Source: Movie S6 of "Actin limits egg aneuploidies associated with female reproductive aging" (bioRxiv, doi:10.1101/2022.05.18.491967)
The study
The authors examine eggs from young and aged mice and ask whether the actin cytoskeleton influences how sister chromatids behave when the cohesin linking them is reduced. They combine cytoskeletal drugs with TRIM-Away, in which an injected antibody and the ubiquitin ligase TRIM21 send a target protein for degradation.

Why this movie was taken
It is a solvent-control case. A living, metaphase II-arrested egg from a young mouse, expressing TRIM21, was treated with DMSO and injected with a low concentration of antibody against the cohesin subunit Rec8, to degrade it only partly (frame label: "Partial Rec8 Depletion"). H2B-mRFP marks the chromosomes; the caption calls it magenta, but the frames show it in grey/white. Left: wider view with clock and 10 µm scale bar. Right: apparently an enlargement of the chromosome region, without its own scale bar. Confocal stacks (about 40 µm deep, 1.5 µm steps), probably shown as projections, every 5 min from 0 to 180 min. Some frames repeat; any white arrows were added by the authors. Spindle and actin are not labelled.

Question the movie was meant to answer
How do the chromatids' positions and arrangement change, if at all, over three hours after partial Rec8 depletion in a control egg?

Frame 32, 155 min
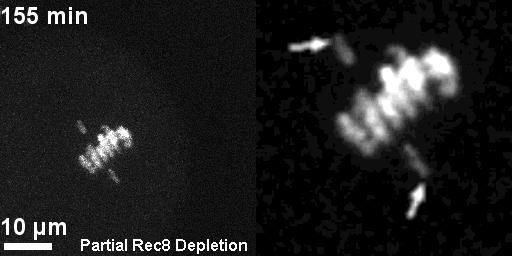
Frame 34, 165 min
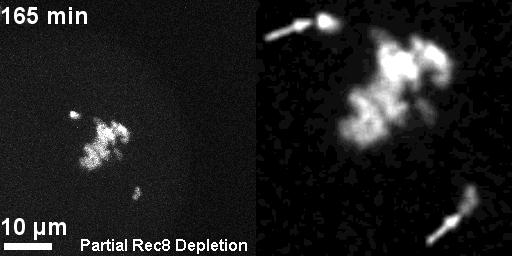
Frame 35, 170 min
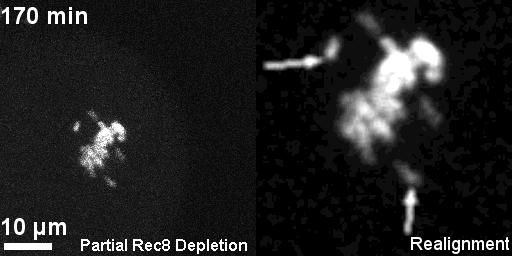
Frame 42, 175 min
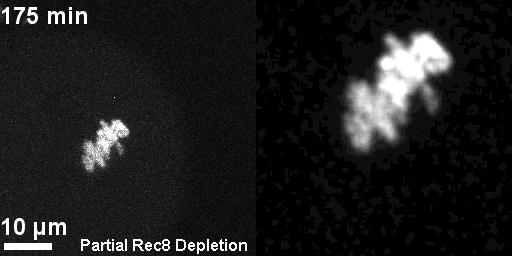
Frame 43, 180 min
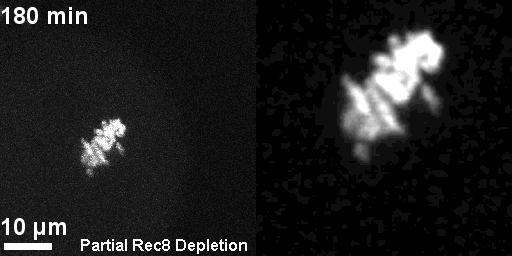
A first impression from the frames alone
Separated chromatids travel out, reverse and rejoin the plate at similar speeds. Seen: the spacing is about 12 µm at 155 min, 19 at 160, 21 at 165 and 14 at 170, with both back by 175. The early outward opening and the inward closing are each about 7 µm per 5 min. The line between the bodies stays close to perpendicular to the plate. Established: in anaphase, falling CDK1 activity favours one-way poleward movement, and an unlinked chromatid at metaphase lacks a sister to oppose its pull. Inference: the arrested spindle can recentre single chromatids, perhaps through switching or merotelic attachments plus chromokinesin or actin pushing. If common, fixed-time chromatid counts would underestimate cohesion failure.

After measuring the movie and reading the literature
Stray chromatids swing out, then rejoin the plate
In a mouse egg with weakened chromosome glue, two separated chromatids move to opposite sides of the chromosome plate, turn back within about 15 minutes and appear to merge with it again, an event the authors themselves filmed, labelled and counted.

Two limits first. What pulls the chromatids back cannot be tested here: centromeres, microtubules and actin are unlabelled and frames are five minutes apart. And the merged state is seen for only five minutes, less than the ten the authors require for realignment.

The event itself is real. Two chromatids leave the plate on opposite sides, reverse and disappear into it. At about 4.8 px/µm their spacing is 12.05, 19.07, 20.83 and 13.52 µm at 155, 160, 165 and 170 min, with neither outside at 175 or 180. The plate hardly moves, and the only repeated images are a labelled freeze.

'Similar speeds' is true only of the pair's spacing, +7.0 and -7.3 µm in single steps. The partners differ: in the return step one moves 2.4 µm and the other 6.0 µm. Positions are projected. Two further bodies lie off the plate at 170 min; the arrowed match is the shortest, but an exchange is not excluded. An intensity test for rejoining was inconclusive because the plate saturates.

Tracking off-plate bodies in four other movies gave returns in three. In DMSO Movie S5 a body reaches 12.2 µm and is back by 105 min; in DMSO Movie S14 one at 9.9 µm is gone five minutes later; in Cytochalasin D Movie S7 an early stray returns, before lasting scattering. Movie S3 speaks against a general rule: neither of its two far chromatids returns. That is 4 of 5 eggs with Movie S6, but the two-sided, simultaneous reversal occurs in only 1 of 5. These are selected examples, not rates.

The likely reading is that single chromatids on an arrested spindle can make reversible excursions. Attachment switching, merotely, chromokinesins and actin remain inference; the paper's drugs bear on outward pulling and on how often return occurs. That fixed-time counts would miss cohesion failure is also untested.

The source paper reports it. Its text cites Movie S6; Fig. S4a prints this sequence with 'Separation' and 'Realignment' marked twice; Fig. 2f counts realignment at about 62% in controls and 31% after Cytochalasin D. Fig. 4 adds speeds but no realignment panel. The published version, PMC9858517, adds repositioning to opposite sides of the equator, and fly work describes repeated attachment and detachment of isolated chromatids.

What is left is the unequal return of two partners in one pair and one interval. The finding is sound but ordinary, being the authors' own stated result.

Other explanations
(1) Identity swap between 165 and 170. For: four bodies off the plate at 170, 5 min sampling. Against: arrowed matches are shorter (2.4 and 6.0 µm versus roughly 3.8 and 8.9 µm), one alternative was already beside the plate at 160-165; and nothing remains as far out at 170 as at 165, so the far bodies came in anyway. About 7%. (2) Bodies overlie the plate in projection or leave the stack. For: no z; intensity test inconclusive. Against: stack about 40 µm, both already moving inward at 170, authors scored realignment in 3D. About 6%. (3) Drift or spindle rotation: plate centre moves a few px, axis 40-52 degrees; cannot change spacing by 7 µm. Under 2%. (4) Elastic recoil of residual linkage: not excluded for the small 140 min excursion; a 21 µm gap without visible thread and unequal steps argue against it here. About 5%. (5) Splicing: only a labelled still is repeated. Under 1%. These overlap and are judgements.

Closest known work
Nearest: PMC9858517 (opened), the published version: same Movie S6, same realignment, adds that control chromatids are frequently repositioned to opposite sides of the equator and that some cycle between sides without F-actin. Left over: return speed and unequal steps of the two partners, one pair only. PMC6168270 (opened): fly mitosis after cohesin cleavage; centromeres oscillate across the plate and isolated chromatids cycle through attachment and detachment by error correction (citing Oliveira 2010, Mirkovic 2015, not opened). PMC3149067 (one passage read): cohesion loss and scattering in arrested human cells; no return in that passage. PMC6680117 (opened): intact metaphase II mouse chromosomes average about 0.1 µm/min; paired chromatids. PMC12618256 (passages read): tunable REC8 loss; no matching return found.

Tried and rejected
Intensity conservation to prove rejoining: failed, saturation and about 10% variation. Repeats or splices: only a labelled freeze. Drift and rotation: too small. Identity swap: arrowed match is shorter, not proof. Equal speeds of the partners: rejected, more than twofold difference in the last measured step. Paired, simultaneous return as a general behaviour: 1 of 5 eggs. Universal return: rejected, S3 0 of 2. Need for F-actin: not absolute, S7 shows an early return.

